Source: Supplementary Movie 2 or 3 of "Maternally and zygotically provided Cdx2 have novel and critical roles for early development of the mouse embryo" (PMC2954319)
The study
The authors inject mouse zygotes with reagents that lower Cdx2 mRNA, culture them, film them in 4D and follow every cell to test what Cdx2 does before implantation.

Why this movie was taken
It most likely follows one embryo injected as a zygote with double-stranded RNA against Cdx2, plus DsRed mRNA as an injection marker. Left: DIC (transmitted light) view of the embryo. Right: 3D reconstruction from SIMI Biocell tracking of the same embryo; each sphere is the centre of one cell's nucleus, red for a live cell, white for one that has just died or is about to die. The spheres are tracking marks, not fluorescence. In the study, 15 planes were recorded every 15 min for about 72 h; no clock or scale bar is visible in the two frames supplied.

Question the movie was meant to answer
How do cell number, cell arrangement, cell survival and embryo shape change over time after this treatment?

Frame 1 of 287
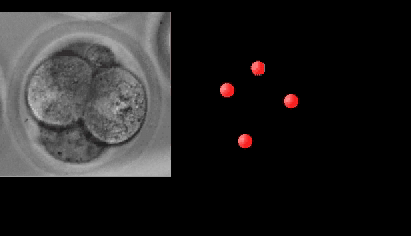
The mouse embryo is at the four-cell stage, still a loose cluster of large, uncommitted blastomeres inside the zona pellucida, the glycoprotein shell that holds them together before they adhere strongly. Two round blastomeres lie in the focal plane, with others partly hidden above and below them; the tracking marks four separate nuclei, all scored alive. The outlines stay round and the clefts between cells are deep, so the embryo has not compacted. The small body wedged beside the upper cells is probably a polar body, a leftover of meiosis that the tracking does not count.

In normal embryos, cleavage divides the egg's cytoplasm without growth. At about the eight-cell stage, E-cadherin adhesion flattens the cells together and they polarise. Later divisions place some cells inside, as future inner cell mass, and others outside, as trophectoderm, an epithelium that pumps ions and water to open the blastocoel. Cdx2 builds up in the outer cells and supports trophectoderm identity.

If this embryo did receive Cdx2 dsRNA, both maternal and zygotic transcripts should be reduced. The test is whether its cells still divide on time, compact, sort, survive and hold a cavity. Nothing looks abnormal yet, though one frame cannot show division timing.

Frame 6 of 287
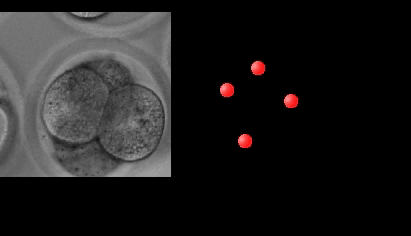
The embryo stays at the four-cell stage. No blastomere divides or dies, and no cleavage furrow appears in the cells in view. If each frame is one 15-minute recording, about 75 minutes have passed, a small part of a stage that usually lasts roughly half a day in mouse, so the absence of division says nothing yet about a delay. The blastomeres are probably in interphase, replicating DNA and preparing for the next cleavage.

The two blastomeres in focus meet along a slightly straighter border, but their free surfaces remain rounded and the clefts deep. That fits loose contact or a small change in focus better than early compaction. The embryo moves together with its zona and neighbouring embryos, so this is drift, not cell migration. The tracked nuclei keep their positions.

Zygotic Cdx2 normally rises only from about the eight-cell stage, so any early effect of knockdown would have to come from loss of maternal transcript. None is visible here.

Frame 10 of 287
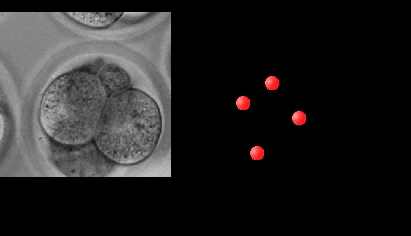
The embryo is still in four-cell interphase. All four blastomeres persist and are scored alive, with no furrow or mitotic rounding in the cells in view. At 15 minutes per frame, about 2¼ hours have been filmed, still well within a normal four-cell stage, so cleavage timing cannot yet be judged against the presumed Cdx2 knockdown.

The two blastomeres in focus now press together along a straighter border, which has held for several frames. This probably reflects a modest gain in contact between soft, turgid cells packed inside the zona, or a slight tilt of the embryo. Compaction would also flatten the outer surfaces and erase the clefts, and neither is happening.

The tracked nuclei shift mostly as a group while the cells hardly move. The shift has about the size and direction of the embryo's earlier drift, so the tracking is probably catching up and no nucleus is migrating. Their slightly closer spacing could reflect small nuclear movements, embryo rotation or marking error. The small body beside the upper cells now has a clear round outline, which still fits a polar body.

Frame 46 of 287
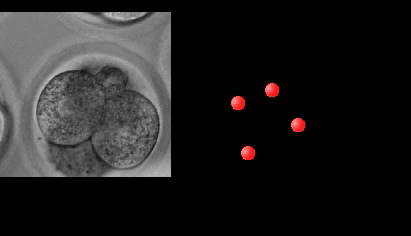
The embryo spends this whole interval in one long four-cell cycle. All four nuclei stay alive and undivided, and no visible blastomere rounds up or forms a furrow. At 15 minutes per frame, about 11¼ hours have now been filmed, close to a normal four-cell stage, so the third cleavage should be due. Because the second cleavage was not filmed, this hints at slow cycling but cannot show a delay caused by the presumed Cdx2 knockdown.

The straight border between the two blastomeres in focus has blurred, while their free surfaces stay round and the clefts deep. Slight cell turning or a focus change probably explains this better than growing adhesion. One nucleus briefly neared its neighbour and moved back, within the range of nuclear wander or marking error.

Three tracked nuclei match the large cells. The fourth projects close to the small round body, and probably belongs to a blastomere lying out of focus behind it rather than to the polar body itself.

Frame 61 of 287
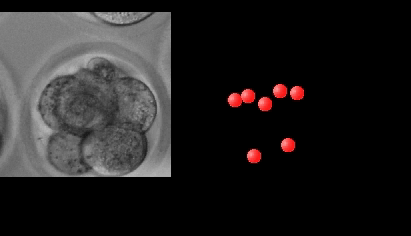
The embryo has entered its third cleavage, and the blastomeres divide one after another. The right-hand blastomere divides first, about 13 to 14 hours into filming at 15 minutes per frame: it elongates, a cleft separates two smaller daughters, and the tracked nuclei rise from four to five. About an hour later two more nuclei divide almost together, apparently the upper-left one and the one above it, giving seven. The lower-left nucleus is still single. Every nucleus is scored alive.

Some asynchrony is normal here, because each blastomere runs its own cell cycle. The four-cell stage lasted at least 13 hours, perhaps slightly long, but its start was not filmed. Whatever Cdx2 remains, these three cells can complete mitosis.

The daughters swing into new positions, probably as they repack inside the fixed space of the zona. Round outlines and deep clefts show no compaction yet.

The small body persists undivided while the nucleus near it divides, which supports a polar body lying by a hidden blastomere.

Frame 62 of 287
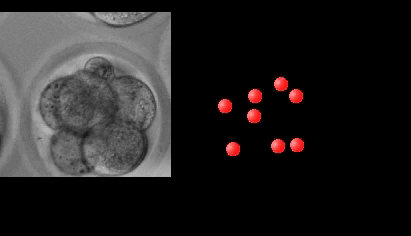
The embryo completes its third cleavage and reaches the eight-cell stage: the last four-cell nucleus, at lower left, splits and the tracking rises from seven to eight, all scored alive. The two new positions lie on either side of the old one. The nearby lower-right nucleus is probably not the source, because it belongs to a recently born daughter that would have to divide again almost at once. The cleft between the two lower cells is already present in the previous frame, so cytokinesis was probably under way before the tracking separated the sister nuclei.

The upper-left nuclei also move apart, probably as sisters finishing separation while their daughters repack.

At 15 minutes per frame, this is about 15¼ hours into filming and roughly one to two hours after the first division, a normal spread. So all four blastomeres divide without death despite the presumed Cdx2 knockdown. The cells remain rounded and uncompacted, as expected just after cleavage; compaction and polarisation usually follow later in this cycle.

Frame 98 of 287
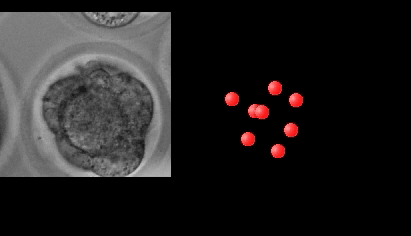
The embryo begins to compact during its eight-cell interphase. The blastomeres flatten against one another, so the deep clefts of the fresh eight-cell stage become shallow, the borders blur and the outline smooths. The change is gradual, clearest in the second half of the interval, and still incomplete, with bulges and notches remaining at the lower edge. E-cadherin adhesion and cortical actomyosin tension probably draw the cells together, as in normal embryos; polarity cannot be judged here.

The eight nuclei neither divide nor die. The lower-left one moves inward, and six come to surround two that overlap in projection. Those two are probably stacked in depth, so they need not be inside cells. The large central disc is grainy like cytoplasm, more likely an overlying blastomere than a cavity.

At 15 minutes per frame, nine hours have passed without a division. Wild-type mouse embryos filmed elsewhere averaged 7.0 hours between the third and fourth waves of cleavage (PMC8096435), so this cycle may already be slow, although culture conditions differ. If Cdx2 was reduced, the cells can still start compacting.

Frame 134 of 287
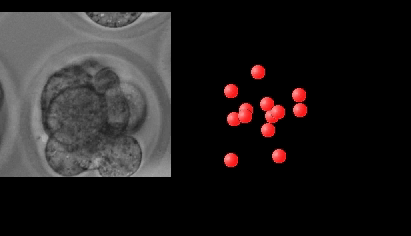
The embryo starts its fourth cleavage and loses its partial compaction as it does so. The blastomeres hold their flattened contacts for about three and a half hours; one then bulges out at the top about an hour before the tracking adds new nuclei. The count rises from eight to 11, pauses, and reaches 13, so five of the eight cells have probably divided. All are scored alive.

Mitotic cells stiffen their cortex and pull away from neighbours, so some loosening is normal. Here deep clefts reopen across the embryo and two large rounded cells protrude at the lower edge, suggesting that adhesion was still weak. The smooth compartment at right looks more like an out-of-focus blastomere than a cavity.

At 15 minutes per frame, the eight-cell stage lasted about 14 hours, twice the 7.0-hour wild-type average reported in another study (PMC8096435), and the divisions already span at least three hours. That could fit slowing by Cdx2 knockdown, but strain, culture or normal variation could contribute, and no untreated control is filmed here. Clustered central nuclei may include inner cells, though projected position cannot prove it.

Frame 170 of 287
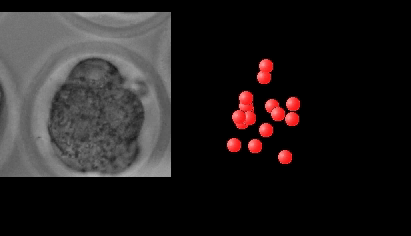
The embryo finishes its fourth cleavage and compacts again as a 16-cell morula. The tracking rises from 13 to 15 nuclei within about 1½ hours and shows 16 by about 4½ hours, although overlap may hide when the last one appeared. The count then holds, so the cells are probably in interphase, and all are scored alive.

Loosening peaks first: an upper cell rounds up until it stands almost clear of the mass, held by a narrow neck. The blastomeres then flatten back together. The protruding lower cells and then the right-hand cell merge into a smoother mass, while the rounded upper cell sinks to a broad cap still marked by a notch. E-cadherin adhesion and cortical tension probably drive this, which weakens my earlier suggestion of poor adhesion: most of the loosening was reversible mitotic rounding.

The right-hand compartment now reads clearly as a blastomere. No cavity is visible, but cavitation normally begins nearer 32 cells. Presumed Cdx2 knockdown therefore has not blocked four-to-16-cell division, survival or compaction; inner and outer fates cannot be assigned from projected nuclei.

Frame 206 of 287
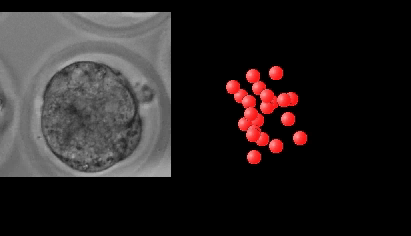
The embryo completes its compaction and enters its fifth cleavage. Over about six hours, at 15 minutes per frame, the rounded upper cell sinks into the morula and the notch below it disappears, leaving a nearly smooth sphere. A lower-right cell bulges out, then flattens against the mass. Outer cells are probably spreading along tight lateral contacts, which supports my view that the earlier loosening was mostly reversible.

The visible nuclei stay near 15 or 16 for about 4½ hours, reach at least 17 by six hours, and rise to about 21 by nine, with overlap hiding some. All are scored alive. Fifth divisions start some 17 hours after the fourth began, a long cycle that could reflect Cdx2 knockdown or culture.

Small bright vacuole-like spots and a paler area inside a sharp right-hand rim could mark early fluid accumulation, but flattened cells would look similar. The embryo is barely larger, so I would not yet call a blastocoel.

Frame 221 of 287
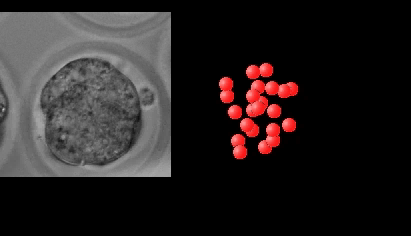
The embryo nearly stops adding cells partway through its fifth cleavage. About 21 nuclei are visible at the start and 22 at the end, so at most a few divisions occur in about 3¾ hours (at 15 minutes per frame), and overlap could account for the extra one. If 16 cells entered this round, only about six have divided seven to eight hours after it began. All are scored alive, so slow cycling, not death, limits cell number.

The morula also loses its smooth outline. The lower-left side bulges, and a notch opens on the left and persists, probably because outer cells round up or local adhesion and tension change. Several neighbouring nuclei shift together, which suggests turning or repacking.

The pale area and sharp rim at right vanish within about 45 minutes without swelling, which weakens my reading of early fluid accumulation. About 55 hours after filming began at four cells, normal embryos usually have a blastocoel. This delay fits Cdx2 knockdown, but culture stress remains possible without a control.

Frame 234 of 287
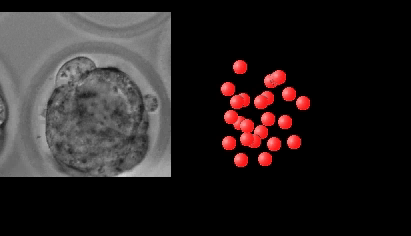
The morula changes shape much more than it grows. The tracking shows about 22 nuclei at the start and 23 after 3¼ hours (at 15 minutes per frame), so the fifth cleavage remains nearly stalled, and all cells are scored alive.

The left-hand notch closes early, so it was a temporary loosening of contacts. The upper side then lengthens into a paler dome with a pale arc beneath its rim. In the last half hour, a translucent, rounded cell suddenly bulges from the upper left while the rest pulls into a rounder mass. A tracked nucleus lies at the matching position, so this is probably a living blastomere rather than a fragment. It may be rounding for mitosis, swelling, or losing adhesion, which would fit an outer layer poorly sealed after Cdx2 knockdown.

The pale centre and curved inner border could mark a small cavity, and the dome could have been fluid that escaped. A focus change or overlapping cells remain possible, so I would not yet call a blastocoel.

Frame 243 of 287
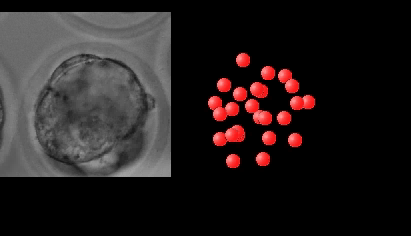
The embryo is probably filling a blastocoel. Over about 2¼ hours, at 15 minutes per frame, the bulging upper-left cell flattens steadily into a thin cap over a large, pale, smooth-walled compartment. The embryo widens, the fluid space under the zona narrows, and the presumed polar body is squashed against the zona. The nuclei also spread apart, mostly leftward, as expected if fluid pushes cells outward. Outer cells normally drive this with Na⁺/K⁺-ATPase, water following ions behind tight junctions.

The cap's nucleus stays single, so mitotic rounding or lasting loss of adhesion now looks unlikely. More probably the earlier dome was a cavity that leaked, letting the cell round up, and has now refilled. Leakiness would fit weakened trophectoderm after Cdx2 knockdown, although normal blastocysts also collapse at times.

A darker lower-right cell lies outside the rounded outline, perhaps poorly integrated or simply at another depth. About 23 to 25 nuclei are visible, all scored alive, so expansion reflects swelling far more than division. Cavitation appears late, not blocked.

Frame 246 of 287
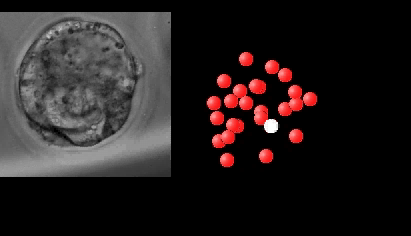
The tracking flags its first cell as dying just as the cavity forms. About 30 minutes into this 45-minute interval, one nucleus near the lower centre, having drifted inward toward a neighbouring pair, is scored as dead or dying; about 24 others stay alive and none clearly divides. The mark itself is still present, so the embryo has not yet lost a cell. Apoptosis would be the likeliest process, though no corpse is identifiable here. In other films, wild-type embryos showed no cell death until the late blastocyst, whereas embryos lacking maternal and zygotic Cdx2 lost cells from the morula stage (PMC4319684). A flag this early would fit Cdx2 loss, but one event, at a position known only in projection, cannot establish it.

In the last frame, a thin, granular outer layer curves around the paler upper interior and almost fills the zona, while rounded cells gather below. This supports an expanding blastocoel with an epithelial wall. The dark lower-right cell now lies within the smooth outline, so it is less likely to be poorly integrated.

That last view jumps in position and focus while the tracking stays frozen, so a refocus or recording gap could account for part of the apparent expansion.

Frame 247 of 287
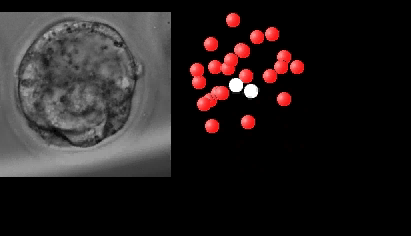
A second cell is now scored as dead or dying, right beside the first. It appears to be one of the close pair of nuclei that the first dying nucleus had approached, and its partner stays alive. About 23 live nuclei remain and none clearly divides. Both flagged marks are still in place, so cells may be starting to fail, but none has yet gone. Two neighbours marked so close together could share a stress, a location or a lineage, but chance is possible, and no shrunken or fragmented corpse can be matched to them. Their central projected position would suit inner cells, where blastocyst apoptosis is commonest, though depth is unknown, so a link to Cdx2 knockdown stays tentative.

The thin outer layer and pale upper cavity keep their size, so the wall holds fluid for now. The nuclei shift almost as one while the embryo stays put, because the tracking is catching up with the earlier jump, so this is not migration.

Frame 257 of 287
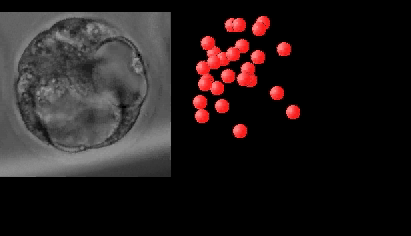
The embryo now holds clear fluid-filled space, which strengthens the case for a blastocoel. Over about 2½ hours (at 15 minutes per frame), a smooth, pale compartment grows at the right and bulges outward. It is bounded by a thin wall, with nuclei at its edge and none marked in its middle, while most nuclei crowd on the opposite side. Outer cells are probably pumping ions, with water following. A second rounded, pale lobe lies below, perhaps another cavity or a fold of the first, though a swollen cell is possible. View and tracking jump abruptly in the last half hour, so refocusing explains part of this change.

The two nuclei scored as dying return to live marking and stay; one is probably flagged twice more, then also reverts. No cell is clearly lost yet. Reversion does not clear them, because in another Cdx2-depleted embryo of this study marks also switch back to live before they disappear. About 26 nuclei are visible, so at most a couple of cells were added. If Cdx2 was reduced, the outer layer can still cavitate, though late and with few cells.

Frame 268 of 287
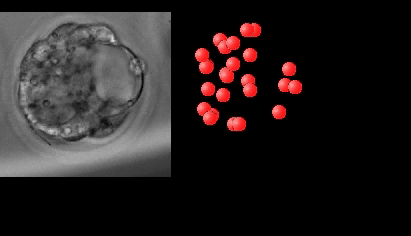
The blastocyst partly collapses, loses what look like its first cells, and begins to refill. In the first hour (at 15 minutes per frame) its outline crumples, the lower pale lobe disappears, the right-hand cavity shrinks and cells bulge at the lower right. This supports the lobe having been fluid space, now lost through a leak or contraction of the wall, though refocusing may contribute. The right-hand cavity then grows steadily, its thin wall rounds out and the bulging cell flattens. The outer layer can therefore still reseal and pump, but the embryo stays smaller than before. Repeated leakage would fit weak trophectoderm after Cdx2 knockdown, yet normal blastocysts also pulse.

Two nuclei are flagged as dying as the deflation begins. Their spacing and position match two rounded, granular cells beside the cavity, and within about 45 minutes both marks seem to leave the tracking. These are the best death candidates so far, although overlap could hide a mark.

Cell division has not stopped. In the last frame a nucleus at the wall of the right-hand cavity splits into two, so an apparently outer cell can still divide. About 24 nuclei are visible at the end, against 26 before, with overlap making the net change uncertain. Most nuclei still lie opposite the cavity, which does not establish inner-cell identity.

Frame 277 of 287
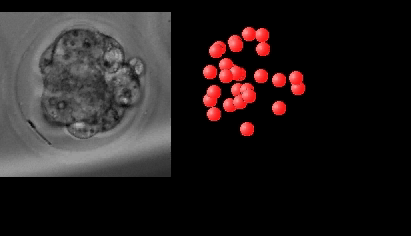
The blastocyst refills, then collapses completely. For about the first 1½ hours (at 15 minutes per frame), the cavity rounds out under its thin wall and the embryo nearly fills the zona, while the two sister nuclei at the cavity wall move apart. The cavity's edge then blurs, and over the next 45 minutes the fluid space disappears, the embryo loses roughly 30% of its projected area and its cells round up into a lumpy mass. A granular cell and a small rounded body protrude where the wall had been. Fluid has probably escaped through failed junctions or a torn wall, and released tension plus actomyosin contraction then draw the cells together. The wide gap beneath the zona makes refocusing an inadequate explanation.

After the earlier partial deflation, this suggests an outer layer that can pump but not stay sealed, fitting weak trophectoderm after Cdx2 knockdown, although normal blastocysts also collapse and re-expand.

All nuclei are scored alive, so the tracking shows no new death as the trigger. About 26 are visible; overlap clearing as the cells regroup, and perhaps one or two divisions, could explain the rise.

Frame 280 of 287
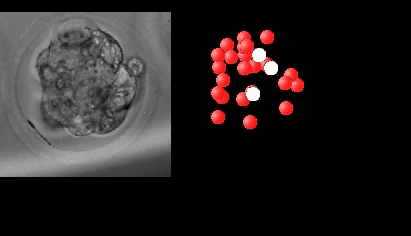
The embryo stays collapsed, and three of its cells are now scored as dead or dying. Over 45 minutes (at 15 minutes per frame) no cavity reopens and the gap beneath the zona remains, so the outer layer either is not yet pumping or cannot hold what it pumps. The right-hand cell that rounded up during the collapse flattens against the mass, showing that adhesion and cortical tension still work, while the small round body outside it, probably the polar body, stays detached.

All three flags appear together at the end, well after the fluid was lost, so these deaths may follow the collapse or share a cause with it. Two cells were flagged during the earlier deflation, before this collapse, so cell failure could also weaken the wall; the order does not settle the cause. Bright vesicles increase in the upper-right cells, near two flagged nuclei, which could mean vacuolation or degeneration, though a focus shift may contribute.

About 23 live nuclei remain, with the total still near 26, so division does not appear to be adding cells. The central nuclei move upward and regroup, probably as the collapsed cells repack. Trophectoderm failure after Cdx2 knockdown fits, but culture stress does too.

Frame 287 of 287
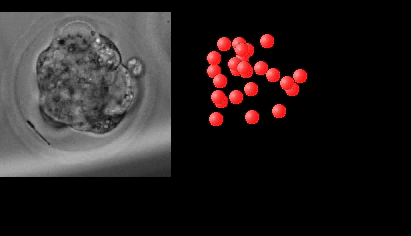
The embryo ends the film collapsed, and it is now probably losing cells. Of the three nuclei flagged earlier, the lower-central one disappears from the tracking after its last flag. Later, one of the two upper-right nuclei also vanishes, while the other seems to return to live marking and stay. Flags turn on and off before removal. About 23 to 25 nuclei remain, all scored alive, but no corpse can be matched to those lost.

Over 1¾ hours (at 15 minutes per frame), the remaining cells tighten into a smoother mass, so adhesion and cortical tension persist. A clear right-hand compartment rounds up, then its inner border fades, while a thin-walled dome swells at the top. These could be local fluid pockets or swollen, failing cells; neither restores a blastocoel.

Overall, the embryo cleaved, compacted and cavitated late, but could not keep its cavity or raise its cell number much beyond 26. That fits defective trophectoderm maintenance after Cdx2 knockdown, though this movie alone cannot exclude culture stress.

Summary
The early mouse embryo divides without growing, then adheres into a ball whose outer cells become trophectoderm, the epithelium that pumps and retains blastocoel fluid. Times assume 15 minutes per frame, and a jump in view near frame 246 could hide a short gap. All four blastomeres divided at about 13–15 h (frames 53–62), giving eight cells. These began compacting by about 24 h, loosened during the fourth cleavage (from roughly 29 h), and recompacted as a 16-cell morula by about 42 h. The fifth cleavage began near 48 h but nearly stalled, with about 22 nuclei visible at 55 h. A cavity probably formed around 60 h and was clearer by 64 h. It partly deflated near 65 h, refilled, then collapsed completely by about 69 h, as the embryo shrank from its zona and its cells rounded up. Dying flags appeared from about 61 h. Two flagged nuclei probably left the tracking during the first deflation and two more after the collapse. The embryo ended at 71.5 h as a tightened mass of about 23–25 visible nuclei without a lasting blastocoel.

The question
The movie answers partly. Cell number rose from four to eight (frames 1–62), to 16 by frame 170, then plateaued near 22–26 (frames 221–287), with a few divisions roughly offset by losses. The cells compacted, loosened in mitosis and recompacted (frames 98–206). No cell was flagged until frame 245; afterwards several were, and about four were probably lost. Shape went from loose cluster to sphere, late blastocyst and collapsed mass (frames 243–287). Thus early development proceeded, while cavity maintenance and late proliferation failed. The study's file list names Movies 1–3 as Cdx2-depleted zygotes. In its two sibling files one embryo stays uncompacted and loses cells, and the other reaches a morula without an obvious cavity and loses cells. The study's embryo given rescuing Cdx2 mRNA makes and keeps a large cavity, with about 30 nuclei and no dying flags. That supports a Cdx2-specific effect, although no untreated control or Cdx2 measurement appears here. Overlapping nuclei limit late counts, and projected positions cannot separate inner from outer cells.

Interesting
Pumping without sealing. The cavity refilled after partial deflation but later collapsed, losing roughly 30% of the embryo's projected area within 45 minutes, so the outer layer may pump yet leak. I am fairly confident of the collapse, less of its cause, since normal blastocysts also pulse. Test with fluorescent dextran entry, ZO-1 and Na⁺/K⁺-ATPase staining, and control embryos filmed alongside.

Division slows before the first dying flag. The eight-cell stage lasted about 14 h, twice the wild-type 7.0 h reported elsewhere (PMC8096435), and only about six of 16 cells had divided seven to eight hours into the fifth cleavage. This suggests slowed cycling rather than early death. I am moderately confident, because overlap hides nuclei and culture conditions differ. Test with H2B-GFP lineage tracking, EdU labelling and more rescued embryos.

Cell death and collapse come close together. Two flagged nuclei matched rounded, granular cells as the first deflation began (frames 258–262), and three more were flagged after the full collapse (frame 280). Dying cells could open the wall, or lost wall tension could kill cells; the order does not decide. Confidence is moderate for the losses and low for the link. Test with a live caspase reporter, sibling analysis, and deliberate puncture of control blastocysts.

